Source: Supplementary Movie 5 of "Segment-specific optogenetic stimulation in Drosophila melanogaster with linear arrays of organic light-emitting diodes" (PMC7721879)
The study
The authors build arrays of 100 µm wide OLED pixels and use their blue light to activate or inhibit sensory neurons in chosen body segments of Drosophila larvae, then record the movements.

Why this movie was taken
It tests stimulation at alternating sites in one animal. A third-instar 5-40-GAL4 > CsChrimson larva (light-gated activator in all sensory neurons) lies dorsal side up in a water-filled PDMS channel on the OLED array, held by an insect pin. Every 10 s one pixel is lit for 3 s (15 µW/mm²), alternating between more anterior and more posterior segments. The view is greyscale under 850 nm infrared light; there is no fluorescent reporter. Added red lines mark a current position, probably that of the muscle contraction; the available description is cut off there. The file opens with a text card. A clock in seconds is printed (118 s in the last frame); recordings were made at 25 Hz, but playback speed is not stated. Scale bar 500 µm. Which end is the head is not labelled in the frames supplied.

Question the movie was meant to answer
How does the larva move before, during and after each light pulse, and does this depend on where the light falls?

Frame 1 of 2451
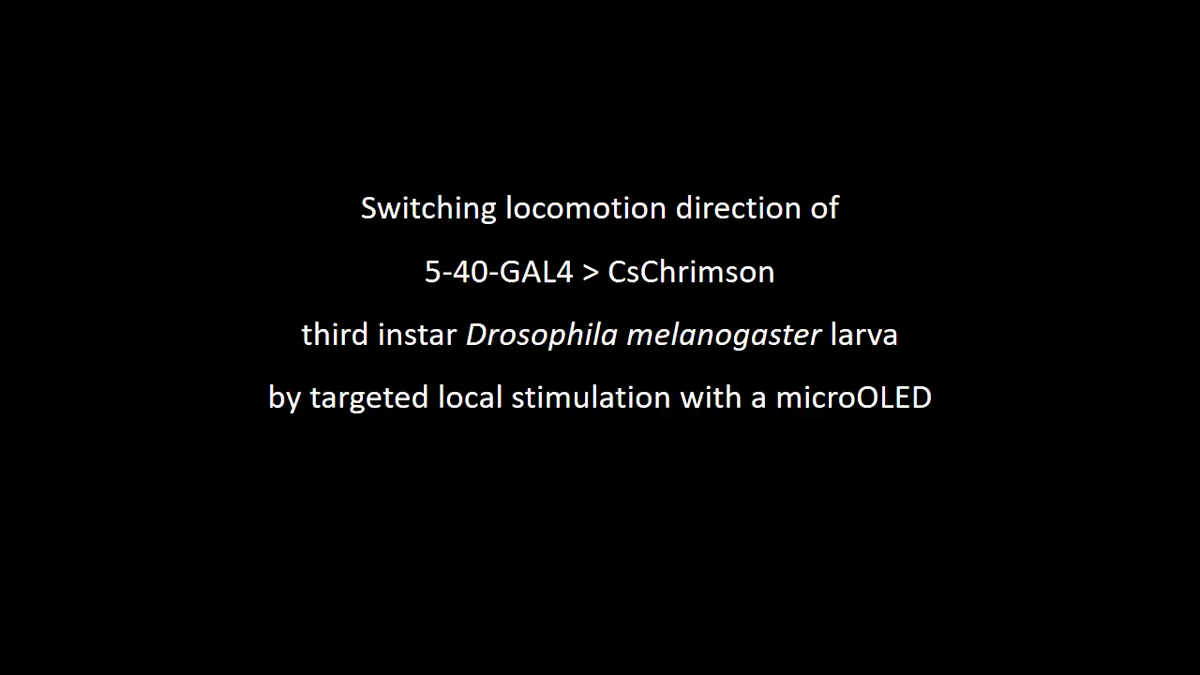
The system is the crawling circuit of a third-instar *Drosophila* larva: body-wall muscles repeated segment by segment, motor neurons and interneurons in the ventral nerve cord that drive them, and sensory neurons in each segment that report stretch, touch and noxious stimuli. From other work, forward crawling is a wave of contraction passing from tail to head, backward crawling is the reverse, and the cord can generate both rhythms without sensory input. Sensory feedback speeds the waves and helps select the behaviour; touch to the head tends to trigger retreat, and touch to the tail forward escape.

Here 5-40-GAL4 puts CsChrimson, a light-gated cation channel, in all sensory neurons. CsChrimson is most sensitive to orange-red light but still opens in blue, so a lit 100 µm pixel should depolarise the afferents of roughly one segment, mixing proprioceptive, touch and nociceptive signals. Alternating the site asks whether the position of that input sets wave direction. The pin and channel hold the animal, so contraction waves, rather than travel, will be the main readout.

The larva's state is still unknown: this frame is only a title card, which announces a switch in locomotion direction that the later frames must demonstrate.

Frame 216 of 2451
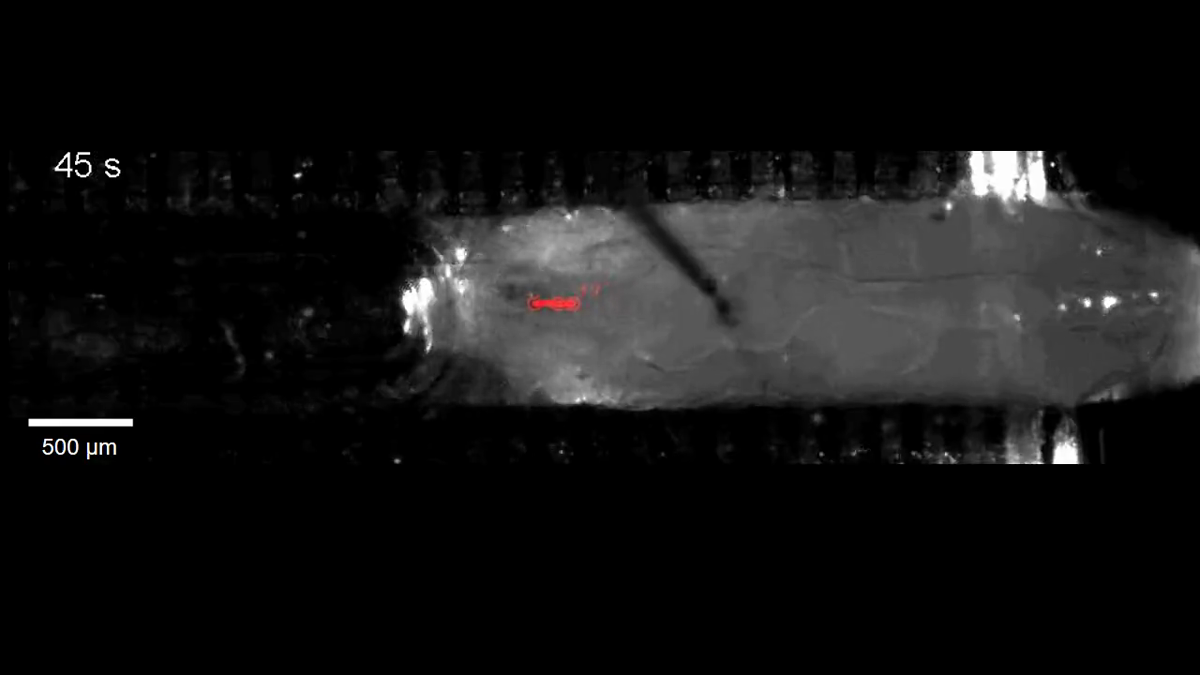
The larva now appears with its body wall at work. The segments near its blunt, fully visible end look brighter and more gathered than the smoother stretch beyond the pin, and the added mark lies over them, so the segmental muscles there are probably shortening. The cord may be starting or finishing a wave at that end. A single moment cannot give the direction of travel. A dark patch inside the blunt end could be the mouthparts, but I would not yet call this forward or backward crawling.

No light pulse is indicated, so this contraction is probably part of unstimulated crawling. The glare along both channel walls near the opposite, tapering end is probably infrared reflection rather than a lit pixel. The larva is thus generating activity of its own, which will be the baseline for the first stimulus; the wave's later course must show which way it runs.

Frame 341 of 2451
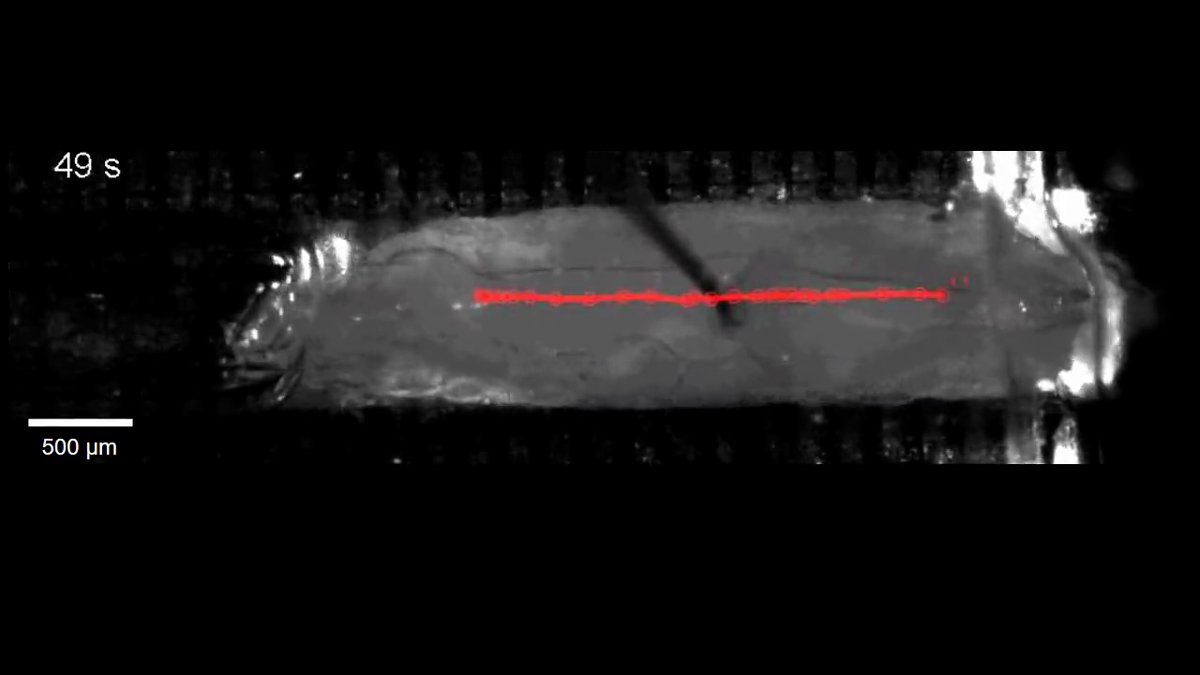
The cord is running a repeating crawl rhythm without light: within about 4 s, two contraction waves start near the blunt end and sweep past the pin toward the tapering end. Each takes roughly 2 s, and the second follows the first by about 2.6 s. As each wave gets going, the blunt end is drawn in and the tapering end pushed out. Later the blunt end re-extends and the tapering end pulls back, because the pin prevents net travel.

Neighbouring segments must therefore be recruited in sequence by premotor interneurons, with muscles behind the wave relaxing. That the far end moves out early suggests the contracting end pushes gut and fluid ahead of it, much as in the piston description of larval crawling, in which head and tail move together (PMC9199175). The tapering end shows paired dark prongs continuous with dark longitudinal lines, probably the posterior spiracles and tracheal trunks. That end is then the tail, and these waves run head to tail: the pinned larva is crawling backward before any stimulation.

The wall glare stays fixed while the muscles cycle, as reflection would.

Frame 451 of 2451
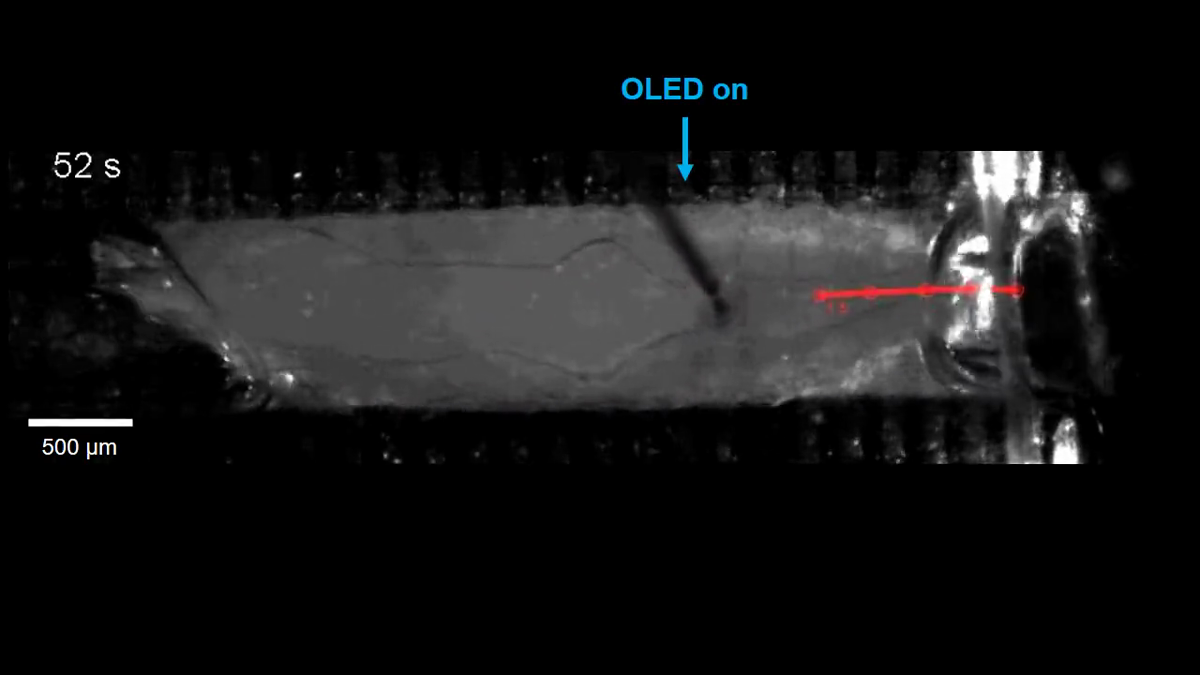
The larva abandons one wave and starts another in the opposite direction. A third head-to-tail wave had just begun when the mid-body pixel came on beside the pin. It advanced about 0.7 mm, then stalled roughly 0.4 mm short of the lit region for over a second, with the segments behind it still gathered. The gathering then turned back toward the head and faded there, while the blunt end re-extended. The tapering tail, already pushed out, withdrew and folded, and a contraction swept from it back toward the pin with the light still on.

CsChrimson probably drove touch, stretch and nociceptive afferents together, a signal the cord may read as a threat from where the body is heading. Touch-sensitive Wave interneurons drive backward crawling from anterior segments but forward crawling from posterior ones (PMC12463391); mid-body input could recruit the forward-promoting set here, though nothing in the frames reports these cells. The pause may be the time needed to silence one rhythm and start the other. With the spiracle-like end as tail, this is a backward-to-forward switch. One trial cannot exclude a spontaneous reversal, so later pulses must repeat it.

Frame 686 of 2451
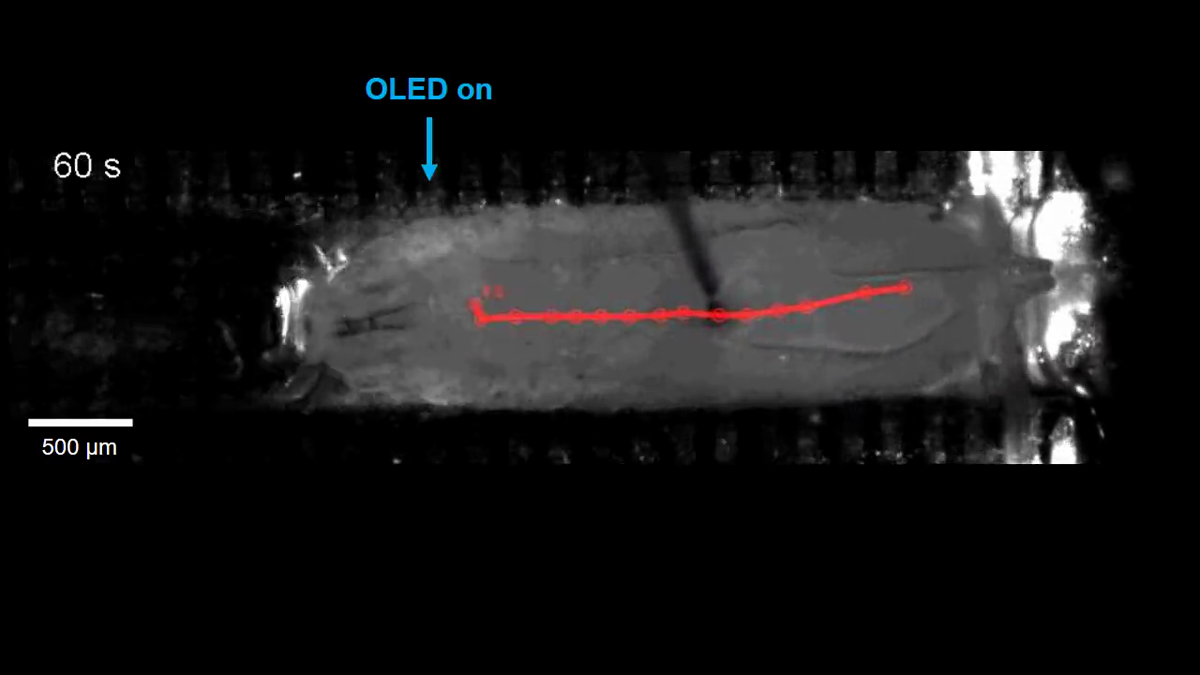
The cord stays in the new crawl direction long after the pulse. The wave under way at 52 s crosses the whole body to the blunt end by 54 s, and further waves follow the same course at roughly one per 1.3 s, until 60 s. The light is off by 53 s, so ongoing afferent firing cannot easily explain this; the pulse probably tipped the central rhythm into a self-sustaining state.

The head can now be placed with more confidence: the tapering end shows two prongs continuous with dark longitudinal lines, probably posterior spiracles and tracheal trunks, while a dark fork inside the blunt end resembles the mouthparts. These waves are then forward, tail to head, and about twice as frequent as the backward waves before the pulse.

At 60 s the anterior pixel is on and the head is drawn in about 0.5 mm further than at preceding wave ends, with the marked contraction held just behind the lit segments. This may be a touch- or nociceptor-driven withdrawal, but no reversed wave is visible yet.

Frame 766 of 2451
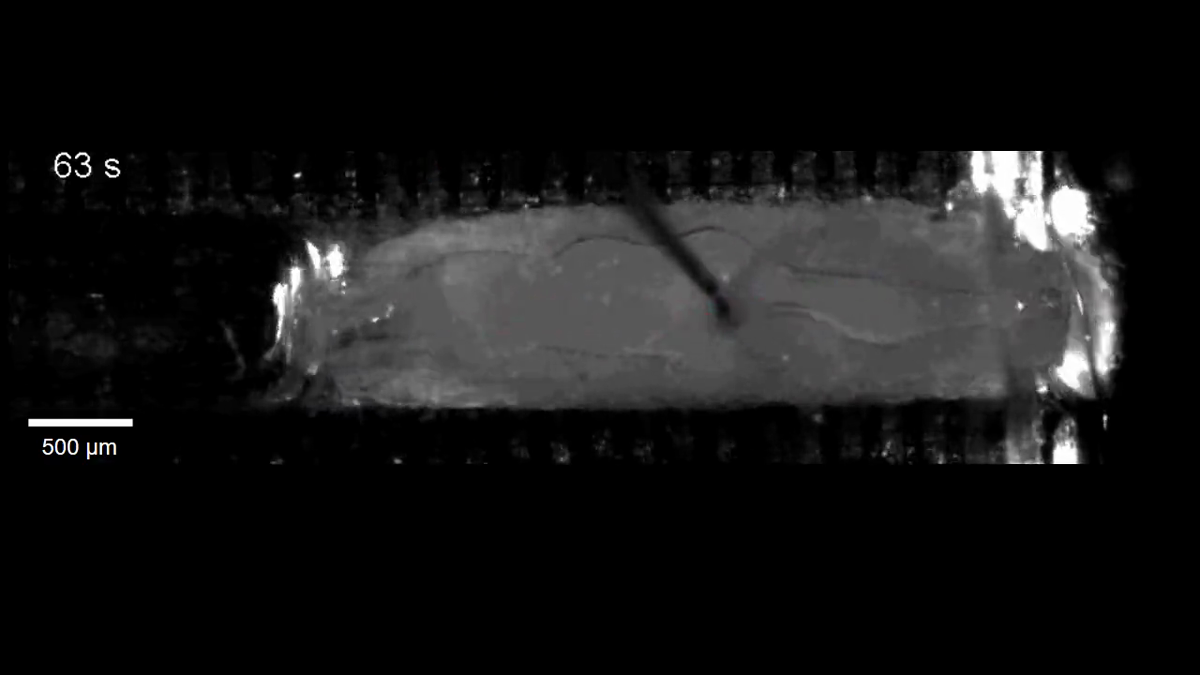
The cord switches back: light on the anterior segments halts the forward wave and starts backward crawling. The marked contraction, which had come up from the tail, hovers just behind the lit segments at 60–61 s while the dark mouthpart fork swings sideways. It then runs back past the pin almost to the tail by late 61 s. At 62 s a second wave starts at the head, which folds in strongly as the tail is pushed out of view. By 63 s, with the light off, the head has re-extended and the tail has pulled in, so the wave has probably crossed the body.

The earlier head withdrawal thus looks like a prelude to retreat, fitting known responses to anterior touch. Probably the afferents inhibit the forward rhythm and release the backward one through descending or local interneurons. Reversal at both sites weakens the case for spontaneous switching. However, each pulse also reversed whatever wave was running, so the site of light and the ongoing direction are not yet separable.

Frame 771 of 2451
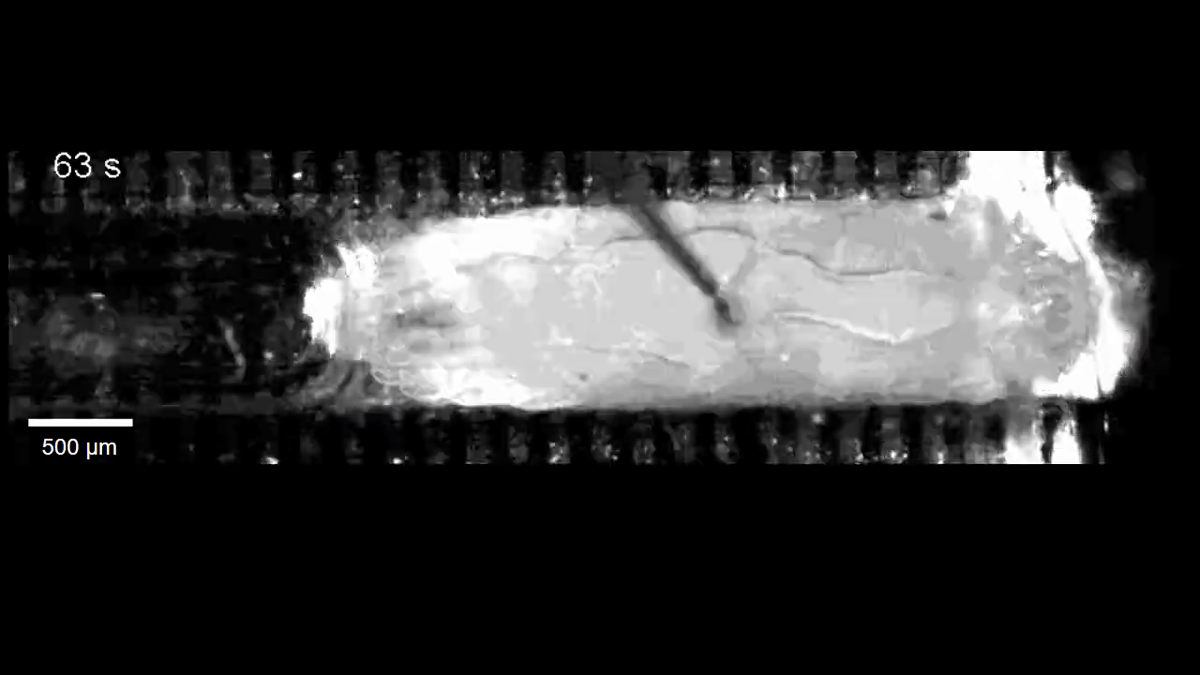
The cord appears to be launching another backward wave just after the light has gone off. Within about 0.2 s the head is drawn in by roughly 0.15 mm, the dark mouthparts shift tailward, and the tail edge moves out by a similar amount. The anterior segments have probably begun shortening and are pushing fluid and viscera toward the tail. A tracheal bend ahead of the pin also seems to shift tailward, while a dark spot near the pin stays put, as if internal tissues move before the mid-body wall contracts. This would fit the visceral sliding known from larval crawling.

As after the first pulse, the new rhythm seems to outlast its trigger, which favours a persistent switch of central state over a reflex lasting only as long as the light. A lone head withdrawal would look the same until the contraction passes the pin. The abrupt brightening of the whole scene is an exposure or editing change, not muscle activity.

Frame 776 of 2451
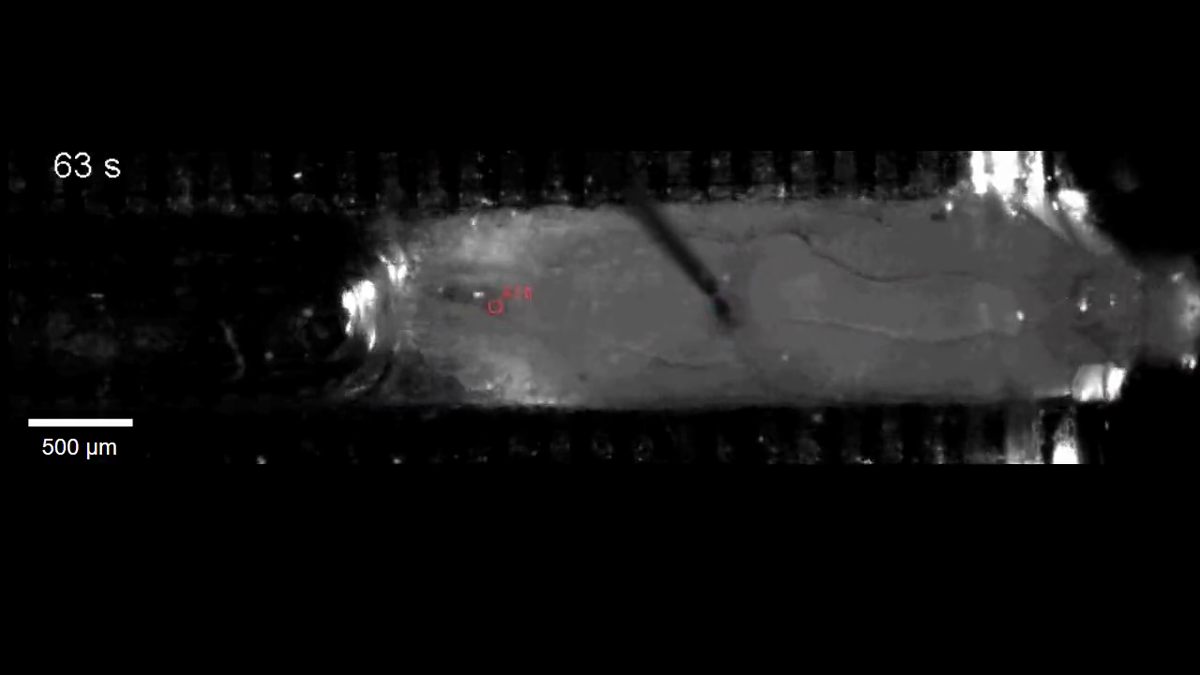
The backward wave that seemed to be launching now has firmer support: the anterior segments are shortening before the rest of the body wall. The head edge and mouthparts have shifted tailward together by almost another 0.2 mm, and the contraction mark has appeared just behind the mouthparts. The tail now clearly bulges out past the channel glare, and the tracheal bend behind the pin has slid tailward, while the dark spot beside the pin has not moved. The head muscles are thus probably pressing gut and haemolymph backward while the mid-body wall is not yet recruited.

This start at the head, with the light off, still fits a central rhythm that outlasts its trigger. The mark has not passed the pin, however, so an isolated head withdrawal remains possible. The head edge has moved at about 1 mm/s over this and the previous step, steadily rather than as an abrupt twitch, which fits the onset of a crawl wave at least as well as a startle-like withdrawal.

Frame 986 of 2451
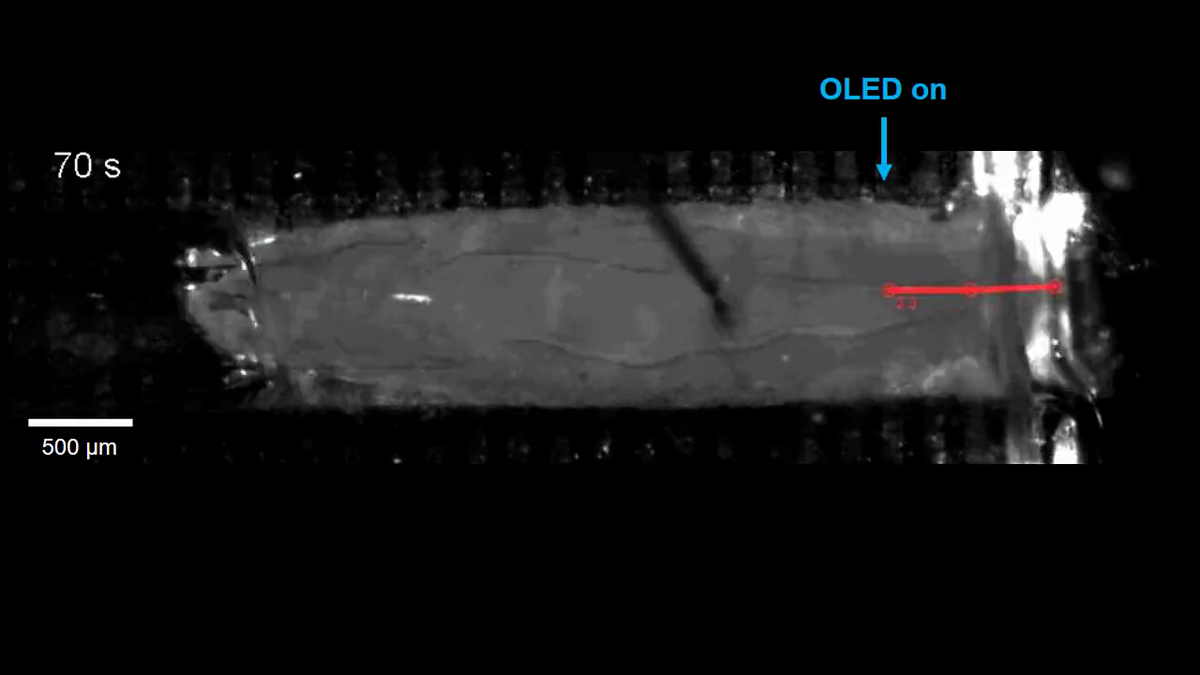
The cord stays in backward crawling for several seconds after the anterior pulse, then switches forward within half a second of posterior afferents being lit. The wave beginning at 63 s passes the pin by 64 s, which rules out an isolated head withdrawal. Two more head-to-tail waves follow, starting at about 65 and 67 s, each folding the head in before the tail shortens. This slower rhythm, roughly one wave per 2 s, persists without light, so the backward state also sustains itself.

A fourth wave starts at the head at 69 s but never passes the pin. As the pixel behind the pin comes on at 70 s, it stops over 1 mm headward of the lit segments. Its mark turns back toward the head, which springs out by about 1 mm, and a new contraction is marked at the still extended tail. A moment later the tail has been drawn in and that contraction runs headward.

Posterior touch or nociceptive input probably releases the forward rhythm. Because the aborted wave was far from the light, the switch must also act over several segments, through long-range interneurons. This third reversal again opposes the ongoing direction, so that confound remains.

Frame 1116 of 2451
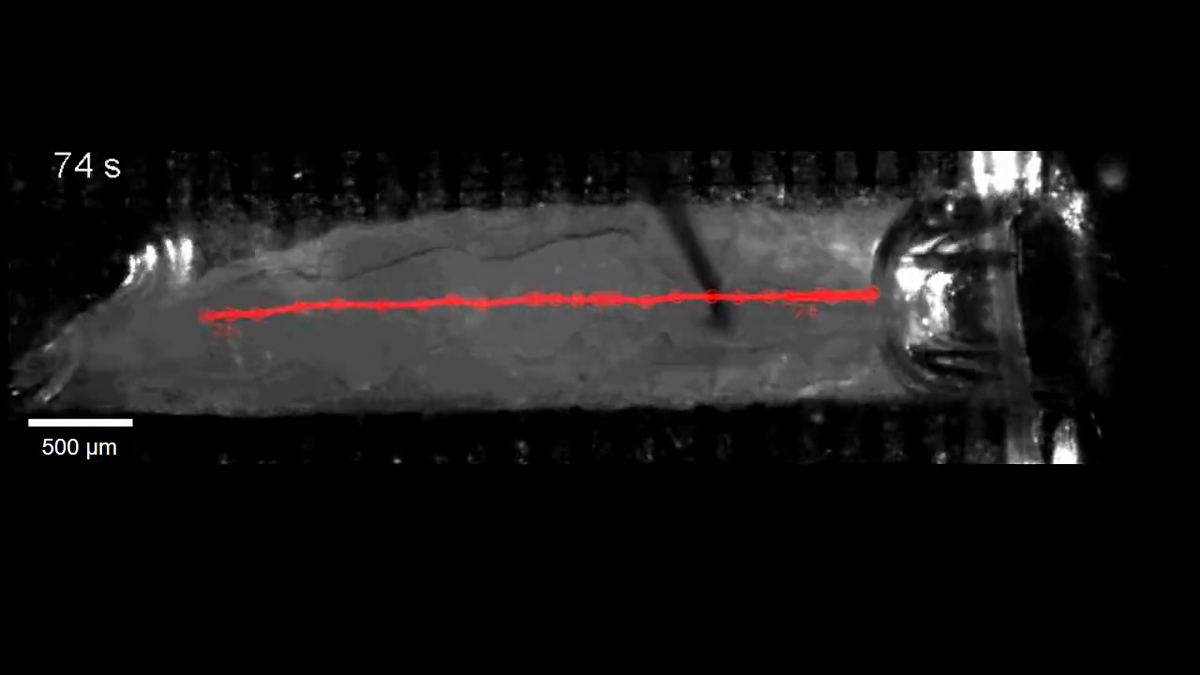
The posterior pulse has switched the cord to forward crawling. The first wave leaves the tail at 70 s and runs headward past the pin by 71 s. Three more start from the tail, two of them followed past the pin. They come about every 1.5 s; two of the four waves start while the pixel is lit and two after it goes off at 73 s, so the forward state again outlasts the light. The first wave draws in a tail that had been fully extended. Each later one folds the tail in further, beyond its resting position, while the head is pushed almost out of view.

By late 74 s, the tail contracts again just as the previous wave reaches the anterior segments. The tail circuit thus restarts as the last wave finishes, probably through end-to-end coupling or intrinsic rhythm. Marks crowd in the stretch just ahead of the pin; if evenly timed, waves slow there, perhaps against the pin's restraint.

